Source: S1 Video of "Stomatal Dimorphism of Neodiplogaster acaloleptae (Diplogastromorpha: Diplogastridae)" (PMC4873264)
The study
The author examines a beetle-associated nematode whose adults come in two mouth forms, narrow (stenostomatous) and wide (eurystomatous). He describes the mouth (stoma) structure, tests which culture conditions affect the forms, and films live animals with food.

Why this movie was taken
It is the record of the narrow-mouthed form with fungus. Several live adult stenostomatous females (laboratory culture NKZ339, not a mutant) and a small number of fungal hyphae were mounted on an agar pad and viewed under a light microscope with a digital camera. The culture was kept on the fungus Botrytis cinerea; the paper does not name the hyphae in the film. There is no fluorescent marker or stain; colours are only those of transmitted light. Single panel with a black border; the front part of one worm is seen among thread-like hyphae. No clock or scale bar is visible in the frames supplied, and frame interval and real duration are not stated.

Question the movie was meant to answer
How do the head, stoma and pharynx (the feeding tube behind the mouth) move, if at all, when this form is with hyphae, and how are any movements timed relative to each other?

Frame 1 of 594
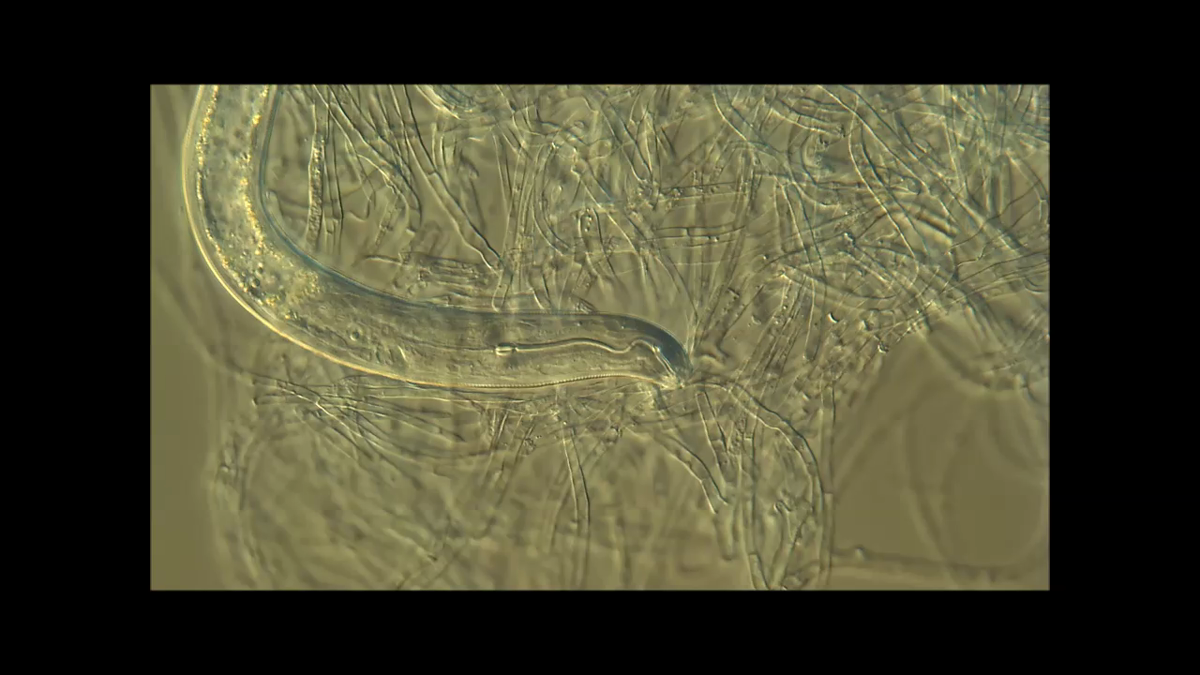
The system is the feeding apparatus of an adult female *Neodiplogaster* of the narrow-mouthed form, with her lips against fungal hyphae. The mouth opens into a narrow stoma, continuous with the cuticle-lined lumen of the pharynx. The lumen runs back as a bright, wavy line through the anterior pharynx to a short refractile piece, probably the thickened lining of the median bulb. A faint line behind it should be the isthmus, and the granule-filled intestine starts near the body bend.

In other diplogastrids, radial muscles pull the three-sided lumen open to create suction, and elastic cuticle closes it again. Their basal bulb is glandular and lacks a grinder, so a worm eating fungus has to breach the tough hyphal wall at its front end, with stomatal armature such as a tooth, and then swallow fluid contents. The film asks whether head, stoma and pharynx move during this, and in what order.

Here the worm has curved her head tip sharply so that the mouth meets the hyphae. The anterior lumen is kinked just behind the stoma, so the pharynx is probably slack or pushed back within the bent head. The bulb lining looks narrow, which fits a closed lumen, but one frame cannot show pumping, piercing or ingestion.

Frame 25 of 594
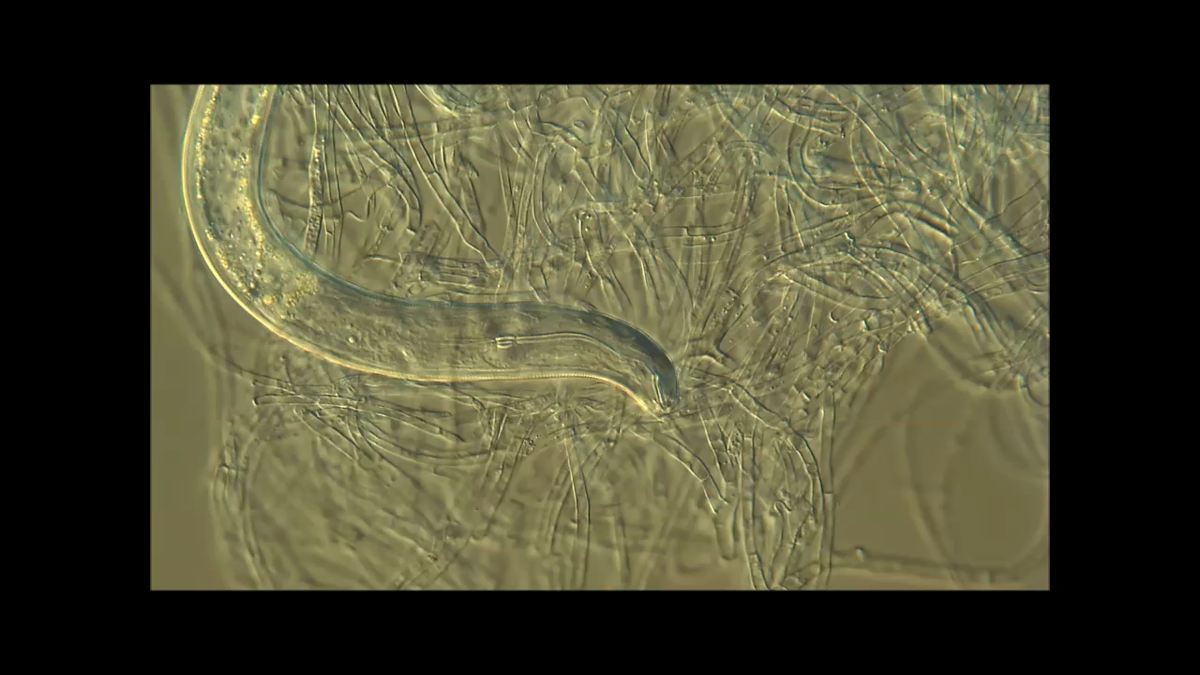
The worm settles her lips among the hyphae and starts pumping, and her stoma slides forward as she does so. She first curls her head further, with the lumen kinked behind the stoma and the median bulb lining narrow. Once the outline of the head is still, the paired stoma rods advance toward the lips by about a third of their own length, and the kink straightens. In the same few frames, around frame 20, the bulb lining opens abruptly into a rounded chamber and the lumen ahead resolves into two separated lines. The bulb closes, opens again near frame 24 and is closing at the end, so this is two pumps and not one sustained opening.

The advance of the stoma is enough to take up the slack, so the kink probably came from a retracted stoma and a slack pharynx. Radial muscles opening the lumen could also stiffen it. Bending alone does not explain the kink, since it disappears with the head still curled. The front edge of the lips bulges slightly as the rods come forward, which fits a push against the hypha. Radial muscles of the bulb and anterior pharynx are probably contracting together, as in the suction phase of other diplogastrids. No puncture or passage of food is visible, so ingestion is likely but not shown.

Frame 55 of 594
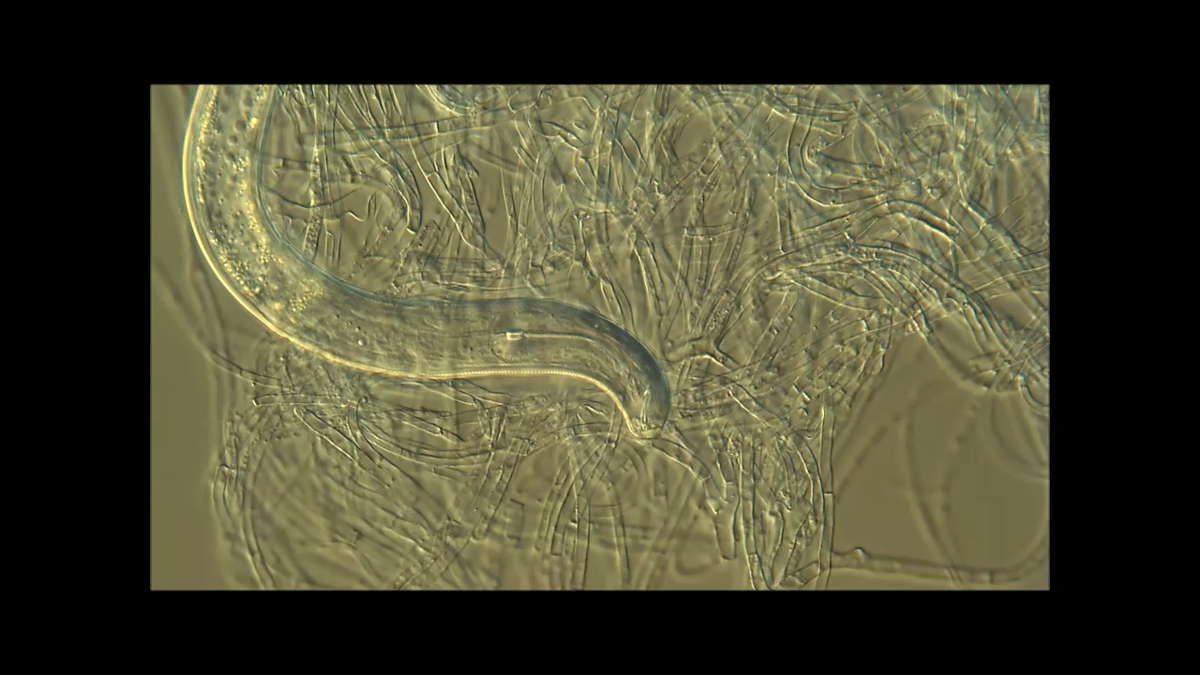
The worm goes on pumping against the hyphae with her head almost still, then stops pumping before she bends again. The median bulb opens and closes three more times, near frames 29, 34 and 39, which with the two earlier openings makes a bout of five pumps, one about every five frames. The lumen ahead widens with each bulb opening. The stoma rods nudge toward the lips at the same moment, within about a frame, and then ease or pause, so stoma and pharynx work as one stroke. Radial muscles of the bulb and anterior pharynx are probably contracting together, and the elastic cuticle closes the lumen when they relax.

From about frame 41 the bulb lining stays narrow and refractile. Only a few frames later do her lips swing sharply toward the inside of the curve, while the trunk stays in place. Body-wall muscle on the concave side of the head is probably shortening locally to move the mouth to a new part of the mycelium. Feeding-type strokes and repositioning are therefore separate here. By the end the stoma rods appear to sit farther behind the lips again, though the tilting head makes them less distinct. No hypha visibly breaks or empties.

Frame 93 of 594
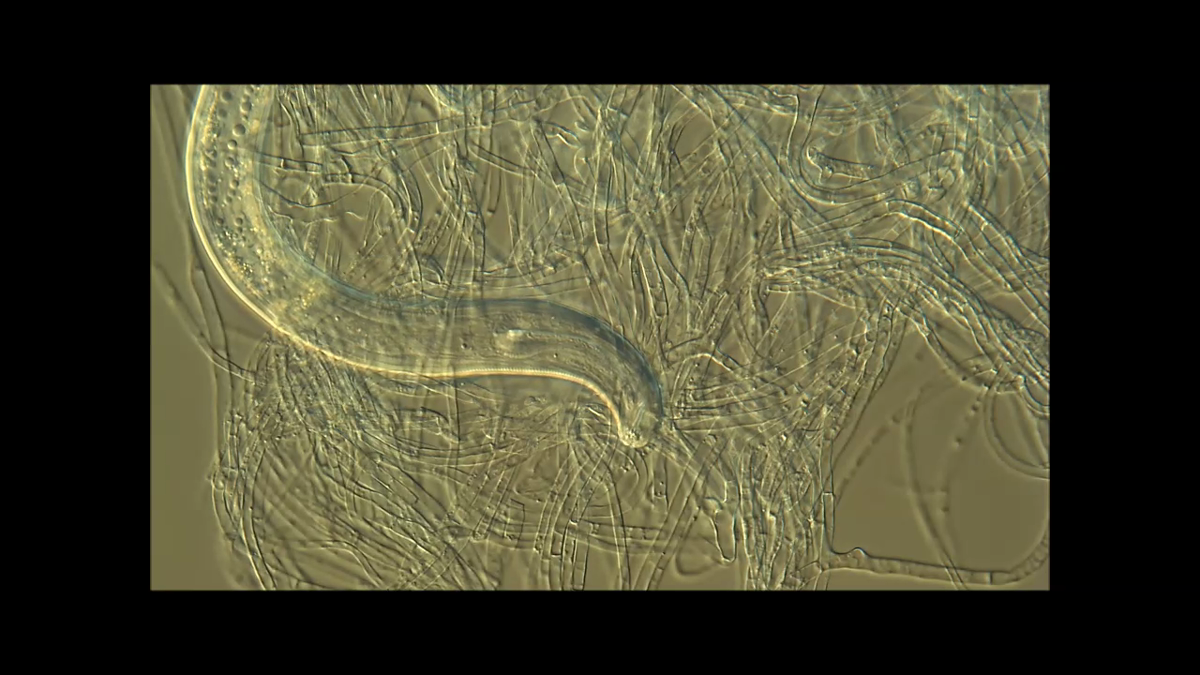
The worm pushes her stoma forward against the hyphae and starts a second bout of pumping. Around frames 57 to 61 the lips press slightly outward while the stoma rods advance clearly farther toward them, and the median bulb opens widely at frames 60 to 62 as this push is completed. The bulb then opens again near frames 66, 70, 75 and 81, closing between, so the bout has five pumps about five frames apart. At each opening the stoma rods also shift a little toward the lips and then back. This repeats the pattern of the first bout and strengthens the idea that stoma protraction and pharyngeal suction are coupled. Later openings look smaller, but focus is drifting and could account for that.

The head barely moves while the bulb is cycling. From about frame 83 the bulb lining stays compact, the stoma rods slip back, and only then, near frames 86 to 91, do the lips swing toward the inside of the curve. The order is again push, pump, stop and reposition. The rods are cuticular walls moving as a unit, and a separate stroke of the tooth cannot be resolved. No hypha is visibly punctured or emptied.

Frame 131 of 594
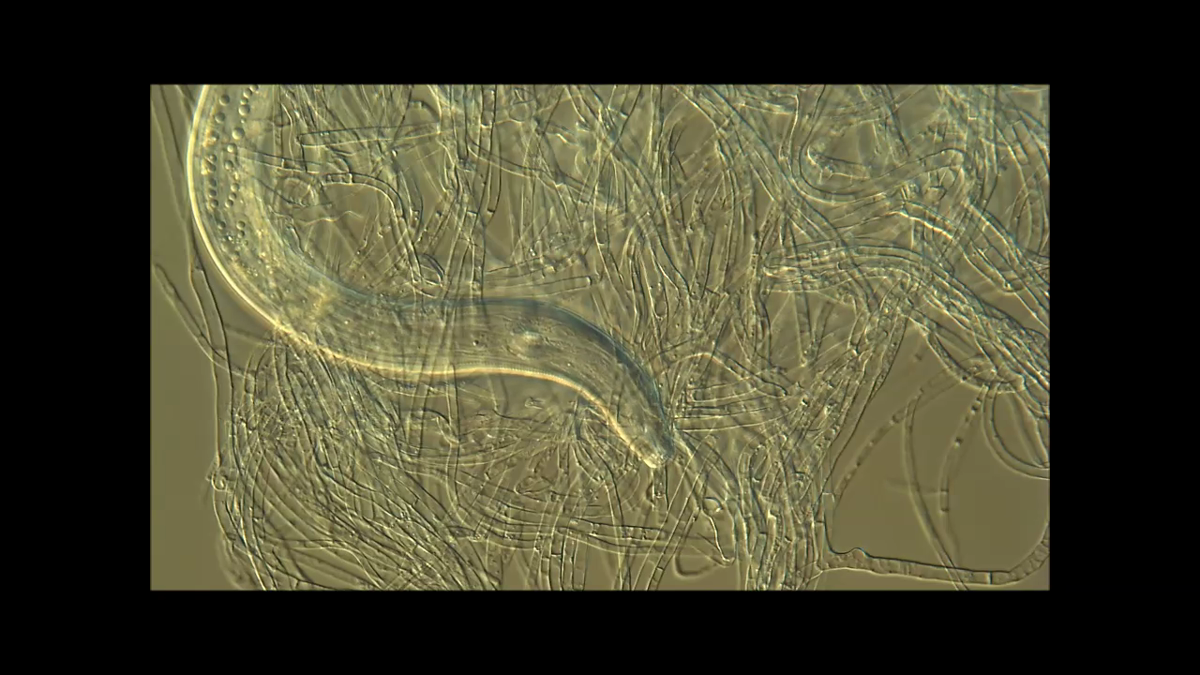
The worm now uncurls her head, probably lifting her lips from one site and pushing them to the next. She holds the tight bend for about the first half of the interval, with the tip edging only slightly deeper among the hyphae, and then swings it outward, ending with a gently curved head that reaches farther forward. Body-wall muscle on the concave side is probably relaxing while the opposite side shortens against the pressurised body fluid. The main trunk curve stays in place, so this is mostly a local head movement.

The median bulb also moves slightly forward, starting before the head swings out. The whole front end may be creeping ahead, or the pharynx may be shifting inside it.

The pharynx stays quiet throughout. The bulb lining remains a compact refractile piece during both the hold and the swing, and it only softens near the end as focus changes, so holding a tight bend against hyphae does not by itself bring on pumping. The stoma is too blurred to show a stroke, and no hypha visibly breaks or empties at the site she leaves.

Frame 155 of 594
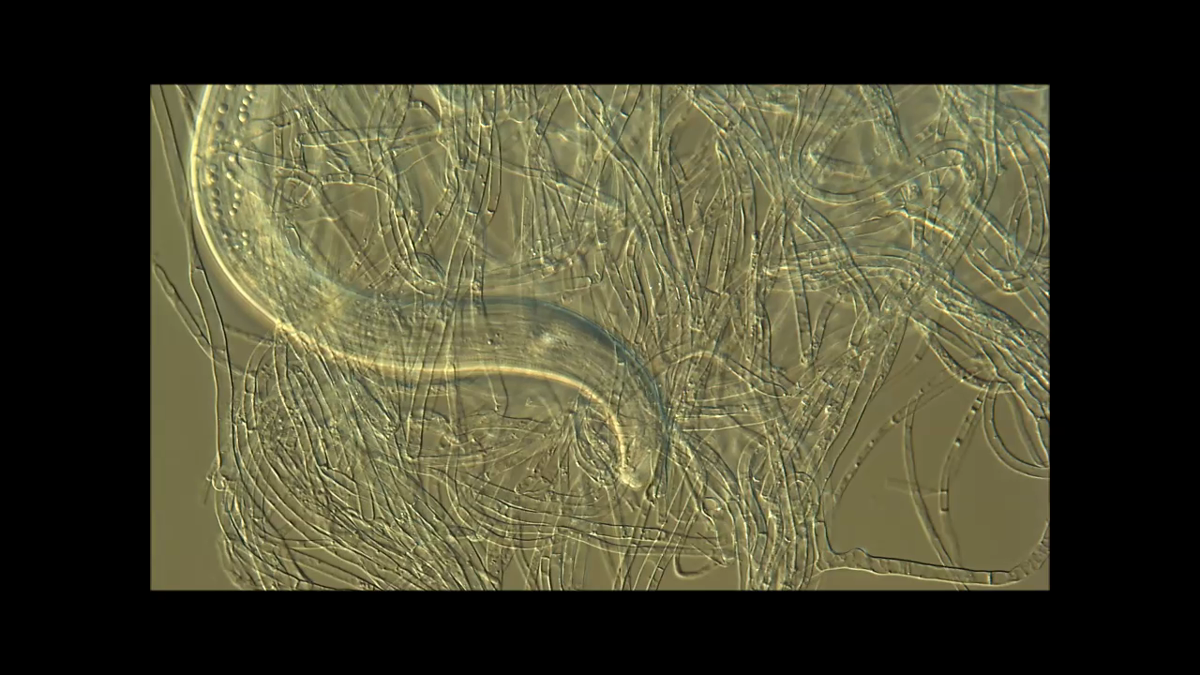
The worm re-curls her head almost as soon as she has uncurled it, so her lips sweep back toward the inside of the curve while also reaching farther forward. She holds the extended posture briefly, then bends steadily through the rest of the interval. Body-wall muscle on the concave side of the head is probably shortening again, and the repeated swings look like probing for a mouth position on the mycelium.

The median bulb creeps forward, and the front of the granular intestine shifts the same way by a similar small amount. This favours the whole front end advancing over the pharynx sliding inside the head, which I had left open.

No pump can be timed against this bend. The bulb lining is only a diffuse bright patch, because focus now lies nearer the body surface, where fine lengthwise lines, probably cuticle ridges or muscle, are sharper. The stoma stays unresolved, and no hypha visibly breaks or empties.

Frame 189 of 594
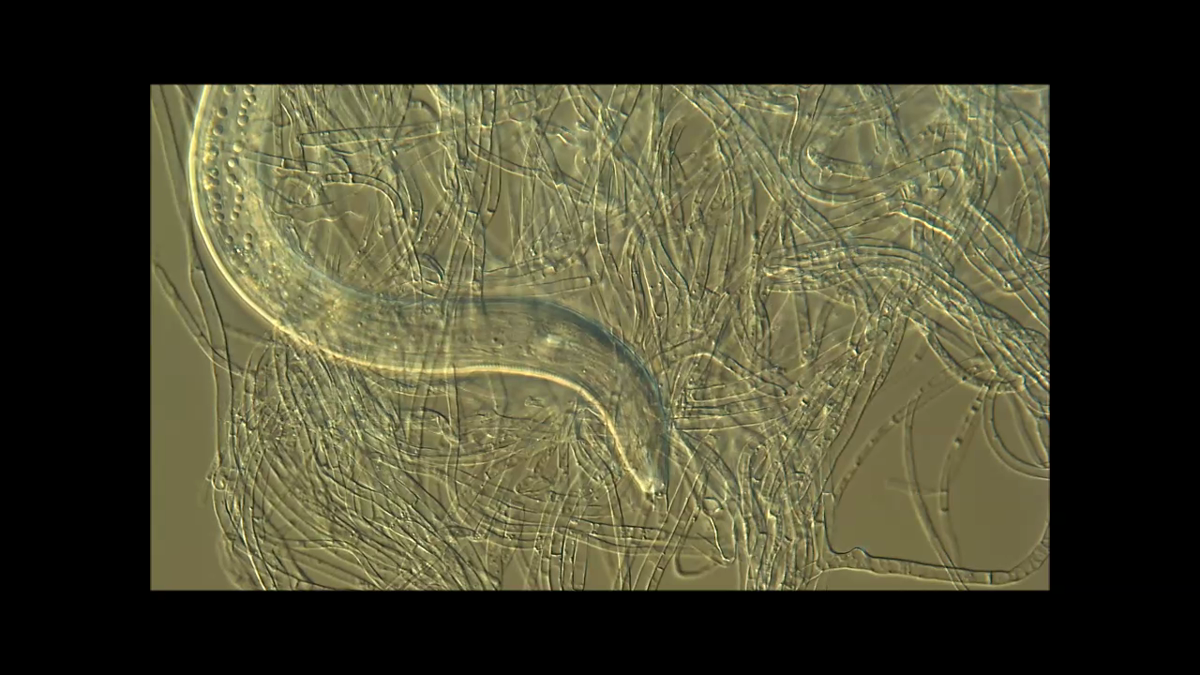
The worm ends another bout with her lips held against the hyphae by swinging her head outward again. She first curls slightly deeper, holds the bend, then eases it slowly, and straightens fastest at the very end, leaving the mouth farther forward and on a new part of the mycelium. Body-wall muscle on the concave side is probably relaxing as the opposite side shortens, the reverse of the last bend. This second bend-and-release strengthens the idea of local probing, although it could also be a steering movement.

The median bulb and front of the intestine barely shift while the lips travel clearly farther, so unbending explains most of this reach, with little advance of the whole front end.

The bulb lining remains a diffuse patch with no convincing open-and-close cycle, so pumping cannot be timed against the swing. The lip region becomes sharper and more refractile at the end, probably because the head tilts into focus. No tooth stroke, puncture or emptying hypha is visible.

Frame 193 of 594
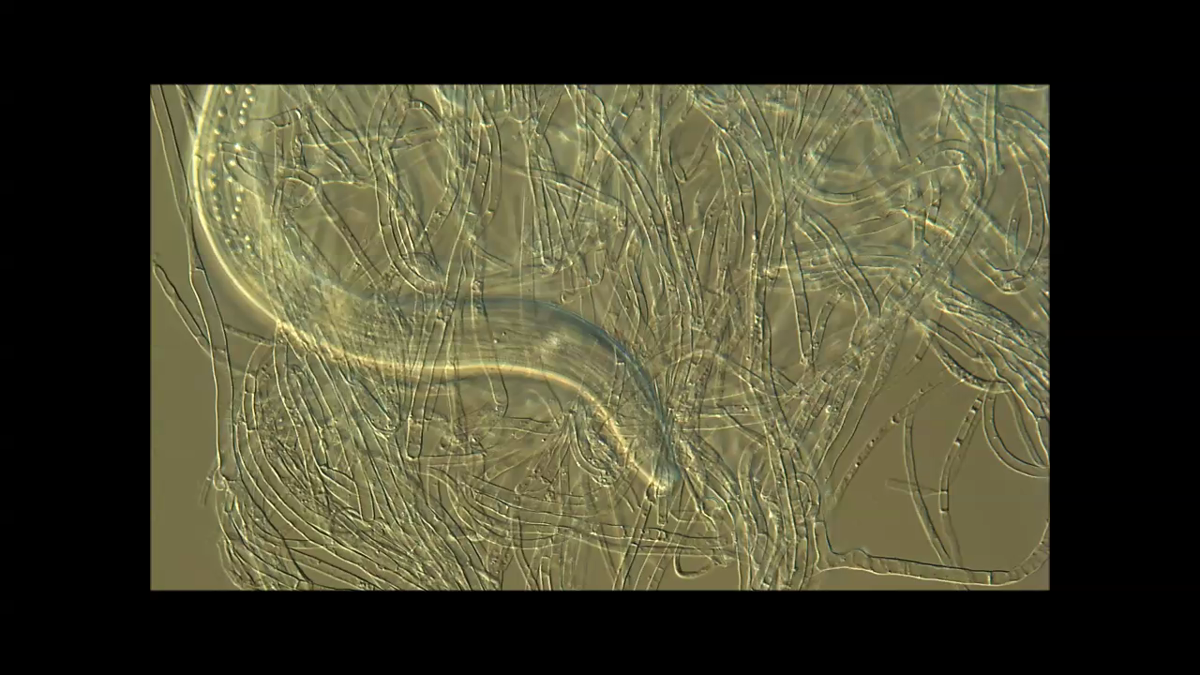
The worm has nearly finished her outward swing and now holds her head almost still among the hyphae. Her lips edge only slightly farther outward, while the median bulb and the trunk curve stay in place. The body-wall muscles have probably reached a brief balance after the fast straightening, so this looks like the pause at the end of a probing movement.

The bulb lining fades to a fainter patch without changing position, but the focus moves to another layer at the same time, so this cannot be read as the lumen closing. At this level, hyphae with visible cross-walls lie sharp across her blurred body, so she is threaded through the mycelium and her lips could touch hyphae at several depths. The stoma is now hidden, and no tooth stroke or pump can be timed against the pause.

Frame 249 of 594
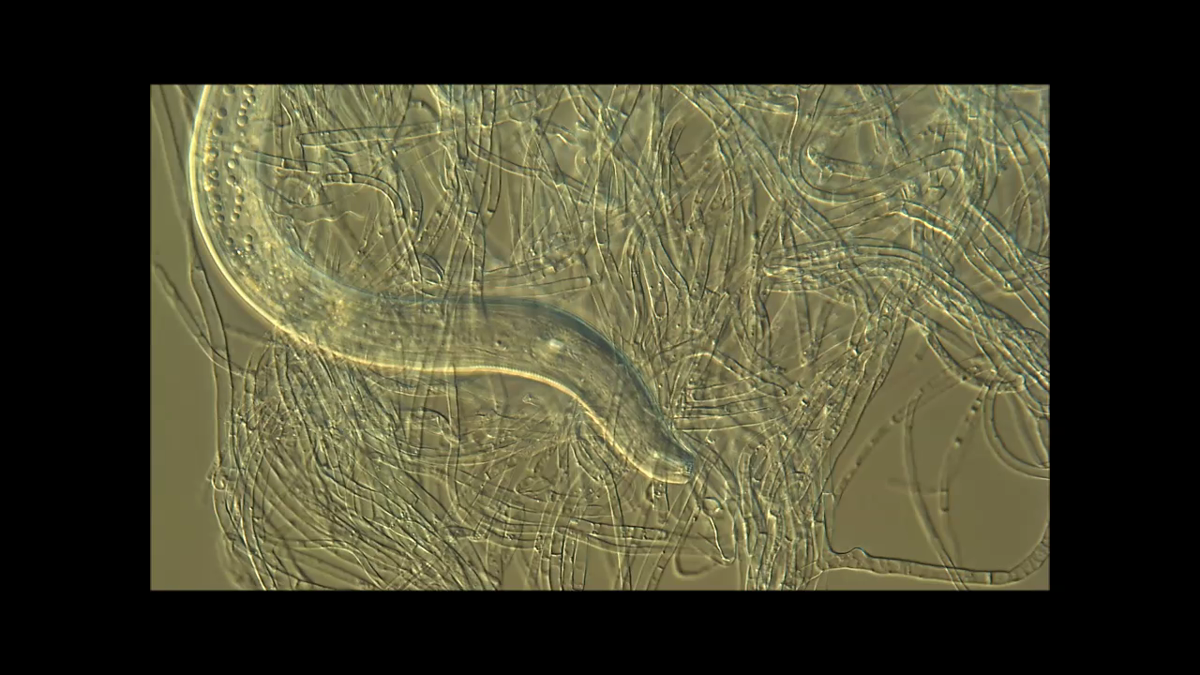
The worm finishes her outward swing and, as soon as her lips reach the new site, begins a third bout of pumping. The lips arrive by about frame 206. From frame 207 the out-of-focus median bulb alternates between a compact patch and a fan of parallel streaks in front of it, seven times up to about frame 238, roughly every four to six frames. The tissue behind and beside the bulb stays steady, so focus drift cannot explain the rhythm. The streaks are probably the bulb wall and opened lining seen away from their best focus, and radial muscles are probably opening the lumen again and again.

The mouth changes over the same frames. The lips become blunter and a dark pit with bright rims shows at the tip during the bout, probably the open mouth. After the last pump, at about frame 239, the bulb lining settles to a compact piece, the pit narrows to thin lines, and only then does the very tip of the head flex a little farther outward. The bulb position and trunk curve hardly shift, so she is working at one spot.

She thus moves her head, stops, pumps with the mouth at the hyphae, stops pumping and adjusts again. No tooth stroke, hyphal puncture or passing food can be resolved.

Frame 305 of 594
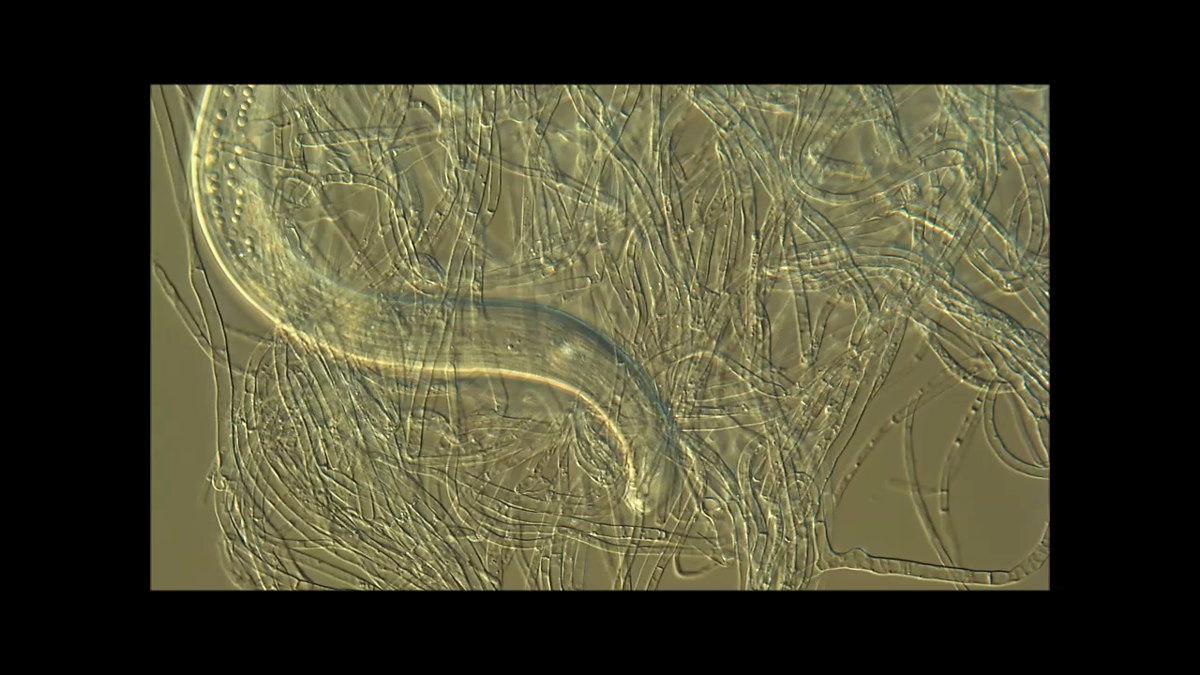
The worm reverses her probing swing and curls her head back toward the inside of the curve, carrying her lips to another part of the mycelium. She first turns the very tip a little farther outward, then swings inward quickly, starting at the lips, and continues more slowly as the bend deepens through the neck. Body-wall muscle on the concave side probably begins shortening near the lips and then recruits more of the head. The alternation of bends now looks like repeated side-to-side searching, though steering remains possible.

The median bulb creeps slightly forward as the head curls, as in the earlier inward bend, while the trunk curve holds. Small advances of the front end may therefore accompany curling.

The bulb lining stays compact during the outward phase and becomes broader and fainter during the curl. Focus shifts toward the body surface too, so I would not call this an opening. The lips end bright and ridged among the hyphae, but no tooth stroke, puncture or emptying hypha can be resolved.

